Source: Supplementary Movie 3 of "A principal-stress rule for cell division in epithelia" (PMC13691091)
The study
The authors film epithelial sheets (several cell lines and mouse intestinal organoid-derived monolayers) on soft, bead-containing substrates, measure the traction forces cells exert, infer the in-plane stress within the sheet, and compare it with cell shape and cell division.

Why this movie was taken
It extends the work from cell lines to a flat monolayer grown from mouse small-intestine organoids (VillinCreERT2-tdTomato), containing mixed cell types, on a soft polyacrylamide gel coated with collagen I and laminin. No drug treatment is mentioned. Three panels appear to show the same field: left, transmitted light (grey); middle, villin-tomato fluorescence (orange); right, apparently the same fluorescence in inverted grey, with red rods giving the local principal stress orientation. Rod length is weighted by stress anisotropy. One frame every 10 min; the printed clock runs from 00:00 to 34:10 (h:min). Scale bar 80 µm. The legend says three days of culture; the methods say ten days before imaging.

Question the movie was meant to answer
In this mixed-cell-type layer, is there any relation between local stress orientation and the orientation of cell divisions?

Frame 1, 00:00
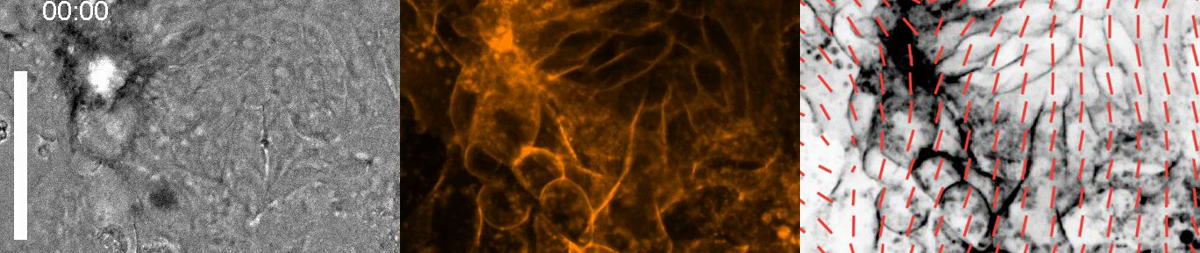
The epithelium is a flattened sheet grown from mouse gut organoids, in which stem and proliferating cells typically lie among Paneth cells, enterocytes and other differentiated types; villin-tomato alone does not tell them apart. In such sheets, actomyosin pulls on the gel through integrin adhesions and on neighbours through cadherin junctions, so each patch carries a stress with a preferred axis. A cell entering mitosis usually rounds up, and its spindle can take direction from prior cell shape, junctional cues or tension. The experiment asks whether division axes bear any relation to the local stress axis when neighbours differ so much.

The layer starts out crowded and uneven. Villin-tomato outlines cell borders and is strongest in a dense cluster that is also refractile in transmitted light, probably piled-up cells, perhaps with dying or extruded ones. Slender cells fan out from one side of it, while broader, rounded cells with strongly labelled contours lie nearby; roundness alone does not make them mitotic. Stress already has regional order, with neighbouring rods nearly parallel over much of the field and turning gradually toward one edge. Yet many of the slender cells lie obliquely or across that axis, so shape and stress do not simply match here. I see no unambiguous division yet.

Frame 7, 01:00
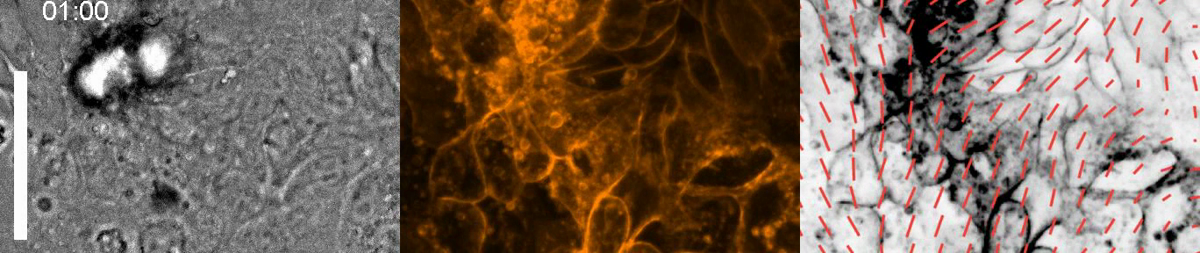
The stress field turns within an hour while the slender cells largely keep their fan-like arrangement. Beside the dense cluster, the principal stress axis swings from steep to oblique, progressively from about 00:20, and now runs closer to many of those cells' long axes. This weakens the initial shape–stress mismatch there; on the cluster's other side the axis stays mostly steep. Because the cells were already elongated, shifting contractile pull, perhaps from the cluster, probably moved the stress first, though the frames cannot show its source. Shorter rods toward the far side of the fan report less anisotropic stress, not necessarily lower tension.

The rounded cells below remodel faster, swelling, narrowing and exchanging neighbours between frames, and a strongly outlined compartment opposite them widens from a slit; it could be a cell or a gap. The refractile mass elongates, then separates into two main bodies by 00:40. These could be extruded or dying cells shifting apart; without a visible cleavage furrow or chromosomes, I would not score a division.

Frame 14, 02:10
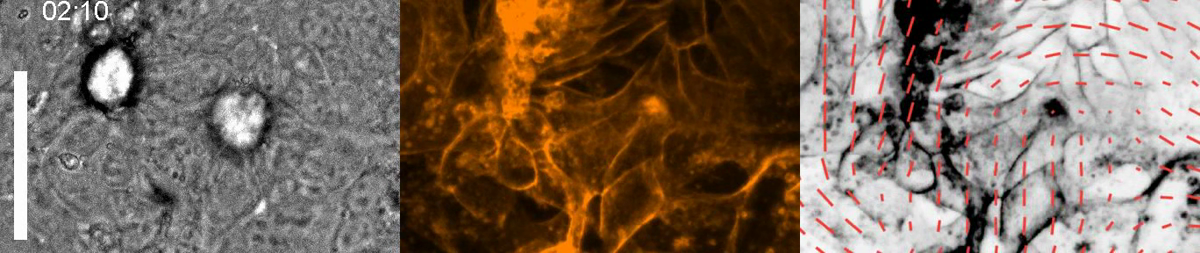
Contractile stress keeps reorganising, and the fan of slender cells now lies under a different pull. In its upper part the principal axis turns briefly steep at 01:10, then swings by 01:20–01:40 to nearly side-to-side, close to the long axes of cells beside the dense cluster but across many farther out. Below the fan the axis stays steep. Short rods between these domains show low anisotropy, as expected where competing pulls nearly balance.

In the upper fan a cell probably divides, the first I can trace to a mother. Its villin-tomato outline rounds into an ovoid about 22 µm across at 01:10, and by 01:20 a new steep border splits it into two cells side by side, which sharpen again by 01:40. The pair lies across the steep stress of 01:10 but close to the side-to-side stress of 01:30, so with stress turning this fast it tests little.

The cluster condenses into a bright column parallel to the steep local stress, perhaps by contraction or crowding. One refractile body breaks away after 01:40 and shifts tens of micrometres per frame with a villin-tomato spot, so it is probably shed material drifting above the layer. Under the column, a broad dome-shaped compartment at 02:00 is crossed by a steep border at 02:10; neighbour rearrangement fits as well as cytokinesis.

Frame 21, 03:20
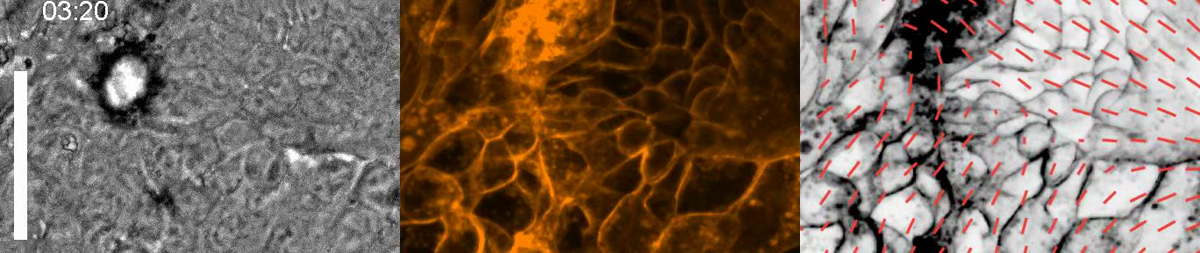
The sheet shifts from a fan towards a cobblestone packing while its contractile stress finds a new common axis. Many slender cells beside the cluster are replaced by shorter, polygonal villin-tomato outlines, mostly from 03:00 onward. Junctional remodelling could do this, though a change in focal height could also expose broader apical outlines.

Below the cluster, stress on one side passes through nearly side-to-side at 02:20–02:40, where central rods shorten, then tilts the other way and aligns across neighbours by 03:20. The brief drop in anisotropy suggests a handover between competing pulls. The thick, strongly labelled stalk there meanwhile opens into compact cells, and the cluster broadens, so its earlier condensation was transient.

The dome-shaped compartment flattens and tilts without resolving into a clear daughter pair, which favours rearrangement over cytokinesis. Abutting rounded cells at 03:00 look pair-like, but without a traceable mother or furrow I would not score them. The drifting body is gone by 02:30, supporting its reading as shed material.

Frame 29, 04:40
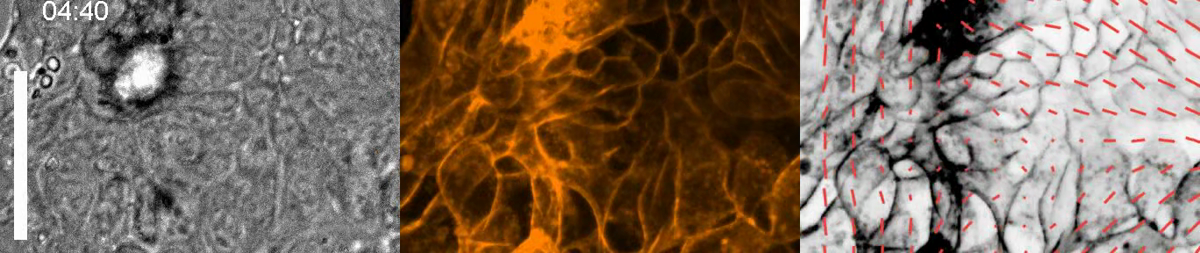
Among the slender cells beside the cluster, one cell clearly divides along the local pull. It swells into an oval at 03:40 with its long axis tilted gently from side to side, and ten minutes later two rounded lobes, their centres about 18 µm apart, meet at a new villin-tomato border. By 04:00 they flatten into polygonal neighbours, as daughters respreading after cytokinesis would. The pair lies within about 10° of the stress, which was already in place, but also along the mother's long axis, so either shape or tension could have guided the spindle.

Lower in the sheet another cell rounds to about 23 µm at 04:20 and becomes two oblique neighbours at 04:30. It is probably a division, but the rods there are too short to test alignment. A large speckled cell away from the cluster swells to more than 40 µm by 04:00 and is split by a thick border at 04:10, with its lobes roughly 20° from the stress. I would score it only as possible, since it is nearly twice as wide as the rounding cells and a folding dome could look the same.

Below the cluster, cells lengthen steeply and gather into a new fan while the central rods shrink. There, elongation accompanies weakening stress anisotropy, so shape and stress separate again.

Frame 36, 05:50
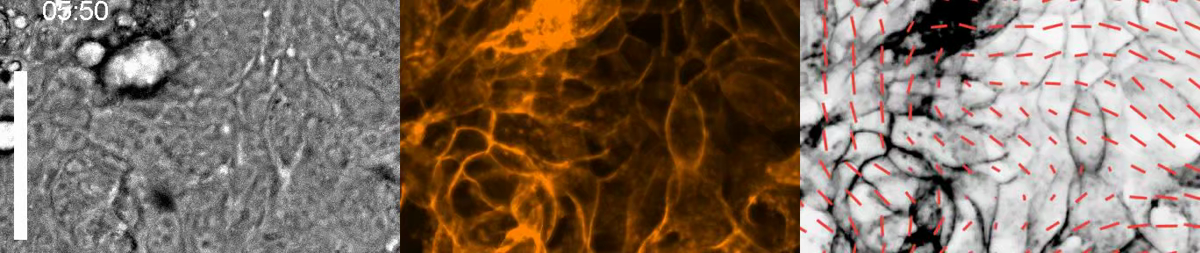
The crowded cells below the cluster repack quickly, and the stress there becomes more ordered. A very large compartment with an oblique internal border rounds into one smooth outline by 05:00. By 05:20 smaller cells occupy its place beneath a thick villin-tomato arch that persists. A collapsing bulge or cells sliding over one another could explain this. Two cells sit side by side under the arch, but a separate neighbour was already there at 05:00, so I would not score a division.

The stress axis there goes from steep through a brief opposite tilt at 05:00, then settles obliquely, with rods lengthening by 05:50. Several borders under the arch come to run nearly parallel to it, so shape and stress now agree locally. Rods stay short among the slender cells beside it.

Farther into the sheet, a slender cell swells into a steep spindle shape by 05:50, at an angle to the oblique stress around it. It could be entering mitosis, but it has not rounded, and a shape change under neighbour pressure fits too.

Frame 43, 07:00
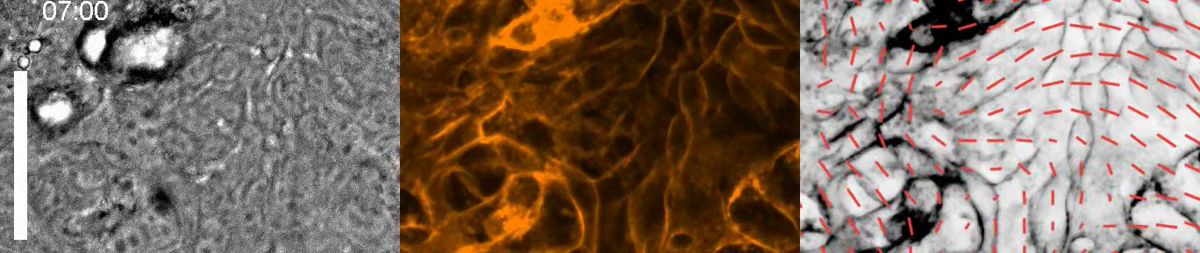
A slender cell farther into the sheet completes a division, and it does so across the stress. The steep spindle-shaped cell of 05:50 becomes two rounded lobes joined at a narrow waist by 06:00, as expected when an actomyosin ring closes between daughters. The lobes lie one above the other, along the mother's long axis but about 80° from the gently oblique stress around them. Here the division follows prior shape rather than stress, though neither is proven to steer the spindle. From 06:10 slender outlines occupy the site, so the daughters respread quickly.

Nearer the far edge a second cell divides. It is a slightly elongated oval about 22 µm across at 06:00, lying along the stress, and by 06:10 it is two lobes whose shared border runs along the stress, so this pair also lies nearly across it, without following the mother's long axis. The two stay in contact to 06:30 and flatten against each other.

From about 06:40, stress turns steep among the lower slender cells. They were already steep, so stress came to match shape afterwards. Around the arch, a small cell above it is squeezed into an oblique band lying across the stress, while cells beneath keep borders nearly parallel to it, so the local agreement is only partial.

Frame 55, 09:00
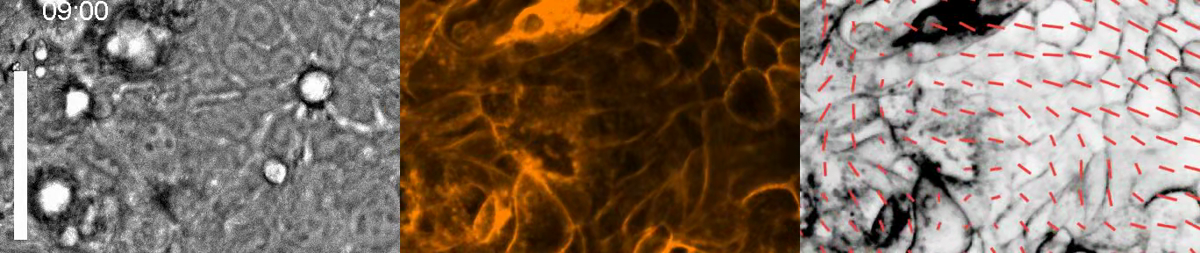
The epithelium repacks again, on both sides of the sheet. Farther in, slender cells give way to rounder, polygonal villin-tomato outlines, most clearly from 08:20, while stress there settles into a shared, gently tilted side-to-side axis. Rods stay long although many cells have become less elongated, so stress anisotropy does not require elongated cells. Lower down, some slender cells and their rods remain steep.

The arch lasts to about 08:00, sharpens into a tent by 08:20, then collapses towards a thick node where several borders converge. Rods beside it shorten from 07:40, compatible with opposing pulls balancing, while stress above it turns steep. The cells beneath lose and regain internal borders, which favours rearrangement over division there.

Two rounding cells elsewhere fit division better. At the far edge an outline rounds to about 21 µm at 08:50, and by 09:00 a new border separates two cells lying roughly 50° off the local stress. Lower down, a steep, strongly outlined cell becomes two stacked rounded outlines at 08:10, a possible division where rods are short.

A refractile sphere appears at 08:10, has moved about 40 µm by 08:20 and then stays nearby, and a second follows by 09:00. They are probably extruded cells or settled debris.

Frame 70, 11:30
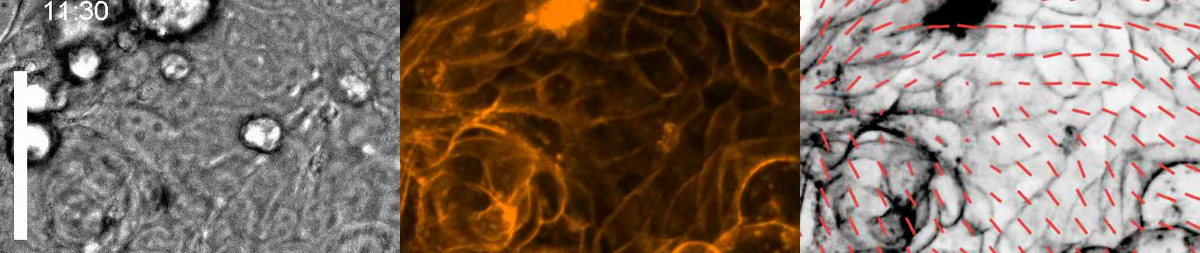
The layer reorganises around the collapsed arch, whose thick node opens and is replaced by a whorl. Curved villin-tomato borders wrap a rounded patch from about 09:50 and nest almost concentrically by 11:30, with matching rings in transmitted light. A bulging dome or cells circulating around a crowded centre could produce this, and one focal plane cannot separate them.

Two cells probably divide within ten minutes of each other. Beside the cluster, an oval about 29 by 21 µm at 10:00 rounds at 10:10, and by 10:20 two lobes meet at a new thick border, about 70° from the stress of 10:10 and not along the mother's earlier side-to-side axis. Above the whorl, a compartment swells to about 27 µm at 10:00 and is crossed by a thick oblique border at 10:10; that pair lies nearly across steep stress, though neighbours sliding together remain possible there.

Stress over the whorl is steep until about 10:20, then turns oblique without following its curved borders. Flattened cells between whorl and cluster initially lie across steep stress, which swings towards side-to-side by 11:00, so stress comes to match shape afterwards. Farther in, the lower slender cells now lean nearly across a shared oblique stress axis. A refractile sphere among them shifts with a speckled villin-tomato patch, so it is probably shed, perhaps dying, epithelium.

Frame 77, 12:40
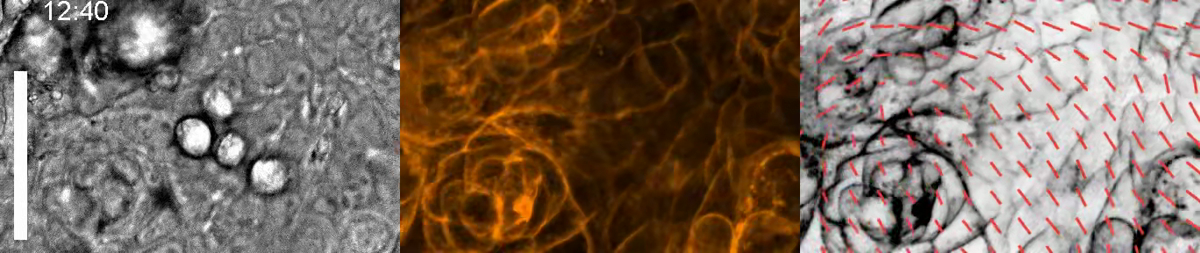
The oblique pull that crossed the lower sheet now spreads toward the cluster. Above it, stress ran side to side; from about 11:50 rods rotate row by row, and by 12:40 only those beside the cluster stay near side-to-side. Short rods at the old boundary lengthen, as expected when competing pulls give way to one axis. The lower slender cells still lean nearly across this stress, so more uniform stress has not realigned them.

The whorl changes inside a persistent curved rim. Its nested borders give way to a thickly outlined rounded compartment by 12:20, two side by side at 12:30, then several around a bright core. Cells shifting within a dome, or through focus, fit better than division, since no mother or furrow can be followed there. At the sheet's far edge, by contrast, a round outline of 11:50 gives way at 12:00 to tall lobes meeting at a thick border; this may be a division, but part of it lies out of view.

The cluster's dense villin-tomato signal resolves into outlined compartments, so it probably loosens or changes height. Meanwhile refractile spheres cross intact borders, some by tens of micrometres per frame, and gather in a loose group. This strengthens the reading of shed cells above the layer.

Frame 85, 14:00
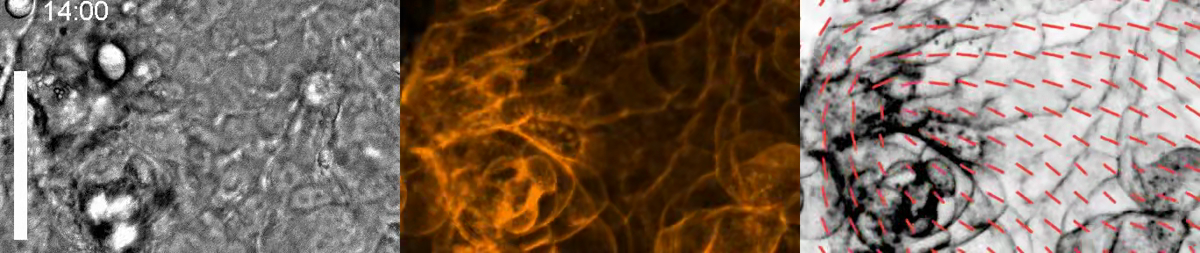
The pull on the sheet turns again, without cell shape following. Farther in, the steeply oblique stress flattens progressively from about 13:10 to a gentle side-to-side tilt by 14:00. Beside the cluster and along the whorl's outer flank it stays steep, so stress now curves around this crowded corner. A free margin with bare gel behind it comes into view there from 13:30, so the steep stress may run along that edge. Several slender borders on the far side remain steep and lie nearly across the new axis.

At the sheet's far lower edge, one smooth villin-tomato outline swells by 13:10 to at least 45 µm across, far larger than neighbouring cells, then gives way to folded lobes by 13:30. A fluid-filled epithelial blister that inflates and collapses fits well, since gut epithelia pump ions and water basally, but pressure is not measured. Its splitting into lobes is therefore not scored as division.

The whorl tightens as its outer flank thickens, parallel to steep stress, perhaps by contraction or piling up. Refractile material collects over it by 14:00, while the loose group of spheres disperses. I see no traceable division.

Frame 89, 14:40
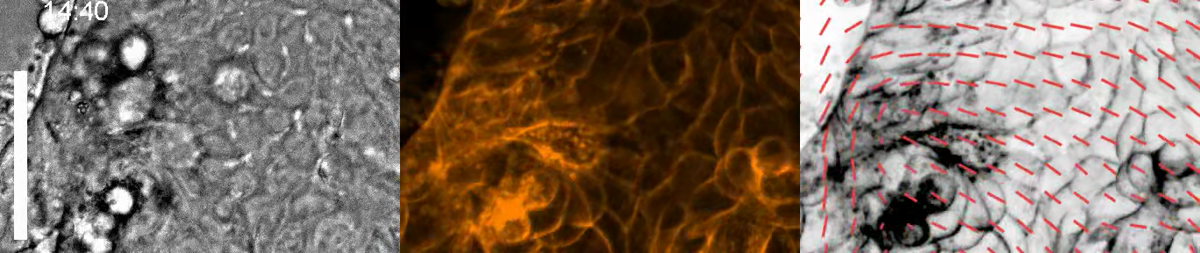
The epithelium's free margin beside the cluster keeps retracting. The smooth villin-tomato-labelled border, with bare gel behind it, draws back roughly 20 µm between 14:00 and 14:50, while cells farther in shift much less, so cells behind it are crowded together. Contraction along the edge, perhaps by an actomyosin cable, or loss of gel adhesion could drive this.

Stress just inside lies nearly parallel to the edge, as expected where nothing pulls from outside. The curved stress I linked to the crowded corner may therefore partly reflect this boundary. Rods along this flank have been mostly steep since the start, so the margin may long have lain just out of view, although stress inference can also be biased at a border; rods over bare gel do not report tissue stress.

Farther in, steep slender outlines give way to polygonal ones while the stress axis barely changes. The folded lobes beyond them round into adjoining compartments around a strongly labelled core; without a traceable mother, I would not score division. The whorl's core condenses, while a refractile body jumps tens of micrometres across intact borders, again favouring shed material.

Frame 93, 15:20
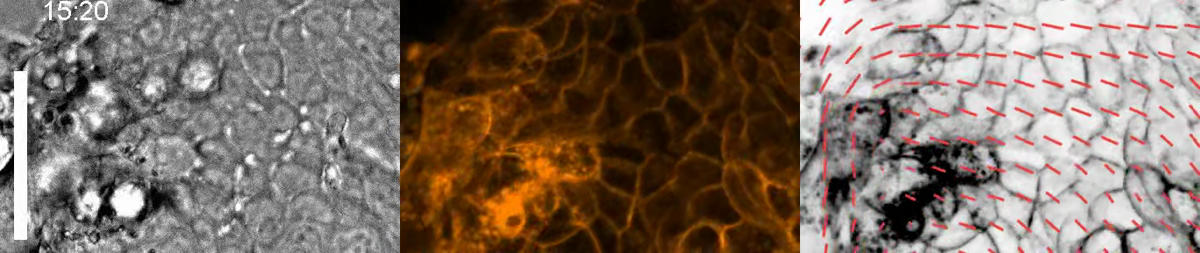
The free margin stops retracting and loses its taut outline. The smooth villin-tomato-labelled edge barely moves after 14:50, turns ragged from 15:00 as rounded bulges appear along it, and the slender cells just behind it give way to broad oval compartments. A slackening edge cable could do this, and so could crowded cells bulging out of plane. Stress beside the edge stays nearly parallel to it, with rods of similar length, so no clear release is measured.

The whorl's nested borders persist to about 15:00. A domed compartment with an internal border opens beside its core at 15:10, then gives way to dense, granular villin-tomato by 15:20. Collapse of a raised, partly dying structure is likely. That border is too brief to score as division.

The rounded compartments across the sheet flatten after 15:00 and lose their strongly labelled core, again favouring a dome. The polygonal cells between keep their packing under gently tilted stress, although several have steep long borders across it.

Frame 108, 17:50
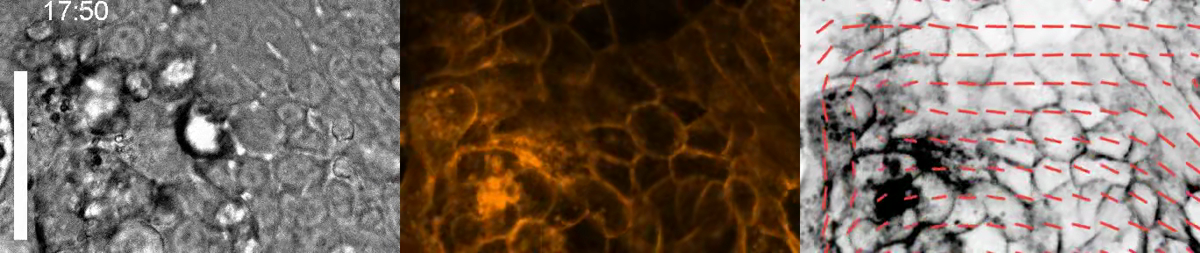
The epithelium rebuilds around the collapsed whorl, and two neighbouring cells lower in the sheet divide in quick succession. A polygonal cell of 16:30 rounds to about 25 µm at 16:40, and at 16:50 a new steep border splits it into two. Its neighbour rounds at 17:00 and is two rounded cells joined at a thick border by 17:10, which remain side by side at 17:20. Both pairs lie side to side, about 40° from the oblique stress. Their mothers had rounded up, so neither outline predicts the axis. An oval cell farther in rounds to about 28 µm by 17:50 and may be entering mitosis.

A taut villin-tomato border arches above the dense core from about 16:10 and tightens by 17:20. Compartments beneath it contain strongly labelled round bodies a few micrometres wide by 17:00–17:20. They may be dying-cell material engulfed by neighbours, as organoid-derived gut monolayers can do (PMC10837083), or internal vesicles.

Stress parallel to the free margin reaches farther inward by 16:10, lengthening rods that had been almost isotropic, then weakens there by 17:50. Beyond the core, stretched borders fan out roughly along the gently tilted stress, so shape and stress agree locally. The paired refractile spheres from 16:10 shift across intact borders without matching outlines, so they are probably shed cells, not daughters.

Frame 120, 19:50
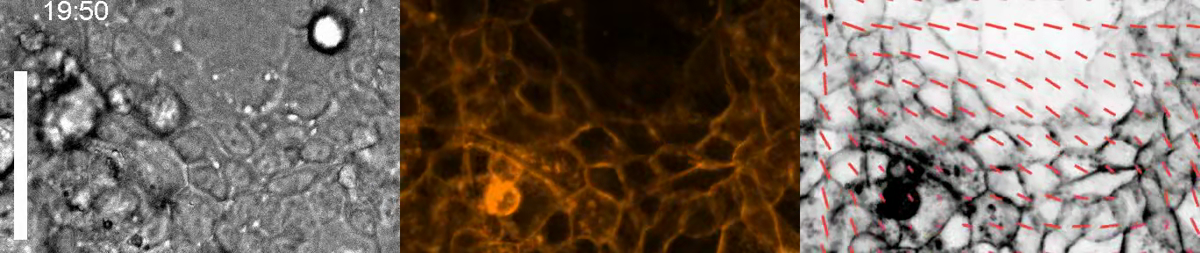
The epithelium now passes through a burst of division. Beside the free margin two cells divide one after the other. The first is round, about 26 µm across, at 18:00–18:10 and is cleft into two tall lobes by 18:20, about 35° from the side-to-side stress. The second rounds next to it at 18:40–18:50, elongates at 19:00 as in anaphase and is two rounded cells by 19:10. This pair lies within about 5° of the stress, an axis its round mother outline did not predict.

Farther in, the cell that had rounded by 17:50 splits at 18:00, about 25° from the stress and along the oblique axis it had before rounding. Near the far side a round cell about 27 µm across at 18:20 is two by 18:30–18:40, probably another division, about 70° off the stress. Neighbouring cells thus divide at very different angles to their local pull.

The shared side-to-side stress lasts until about 19:10, then tilts obliquely across much of the sheet by 19:50; lower down, several elongated cells lie across it.

Under the arch, the core compacts into a ball with a weakly labelled hollow, perhaps an engulfed or dying cell. A speckled, rounded compartment near the free margin flattens after 19:10 and polygonal outlines replace it, probably a collapsing dome or shed material clearing.

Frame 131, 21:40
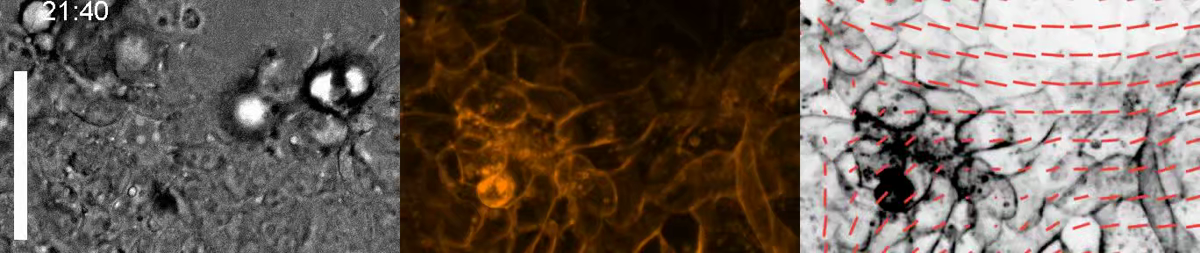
The epithelium comes under a more uniform side-to-side pull, reached through a disordered handover. The oblique axis of 19:50 breaks into opposing tilts by 20:30, with short rods low in the sheet as competing pulls probably balance; side-to-side stress then spreads down from the upper side by 21:20. The longest rods lie where villin-tomato outlines are faint, so part of that pull may be over thin or absent tissue. Steep slender cells opposite the core, evident from 20:30, lie nearly across the new axis at 21:40, so shape does not follow stress.

Under the arch, a compartment beside the compact core swells to roughly 25 µm by 20:30, then gives way to smaller outlines. A transient dome fits better than division. By 21:40 the arch breaks into speckled villin-tomato with rounded compartments above it, probably through repacking around dying material, though focus also shifts around 21:00.

Refractile spheres arrive within twenty minutes and cluster without matching outlines, so they are probably shed cells sticking together. I see no traceable division.

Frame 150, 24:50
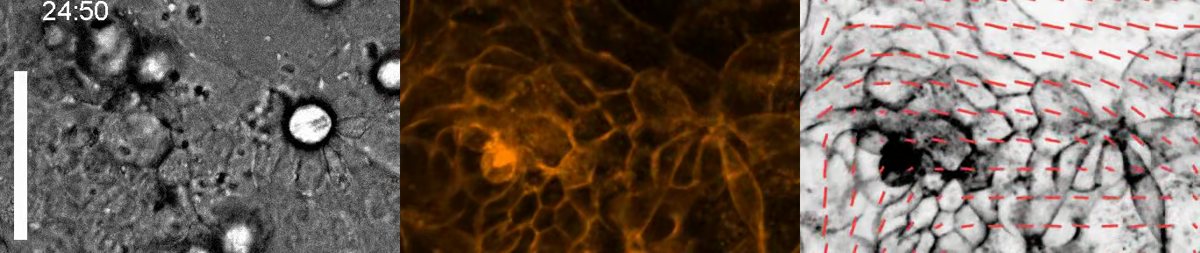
The sheet gathers into two new packings under a side-to-side pull that barely shifts. Below the core, broader outlines give way from about 23:20 to a cobblestone of small polygonal cells, probably through crowding or a change in focal height; I cannot trace mothers, so I would not score divisions. Farther in, steep slender cells fan from one villin-tomato node by 24:50, like a rosette. Such rosettes form around extruding cells in other epithelia, and a refractile sphere sits over this node, but it lay elsewhere at 24:20 and may simply have settled there. Many of these cells lie across the stress, and rods among them are short.

The core lengthens steeply by 22:40 while local stress is oblique; stress turns steep only by 23:50, then nearly loses its anisotropy by 24:50 as the core rounds. The speckled compartment beside it remains large and granular in transmitted light, perhaps a vacuolated or dying mass.

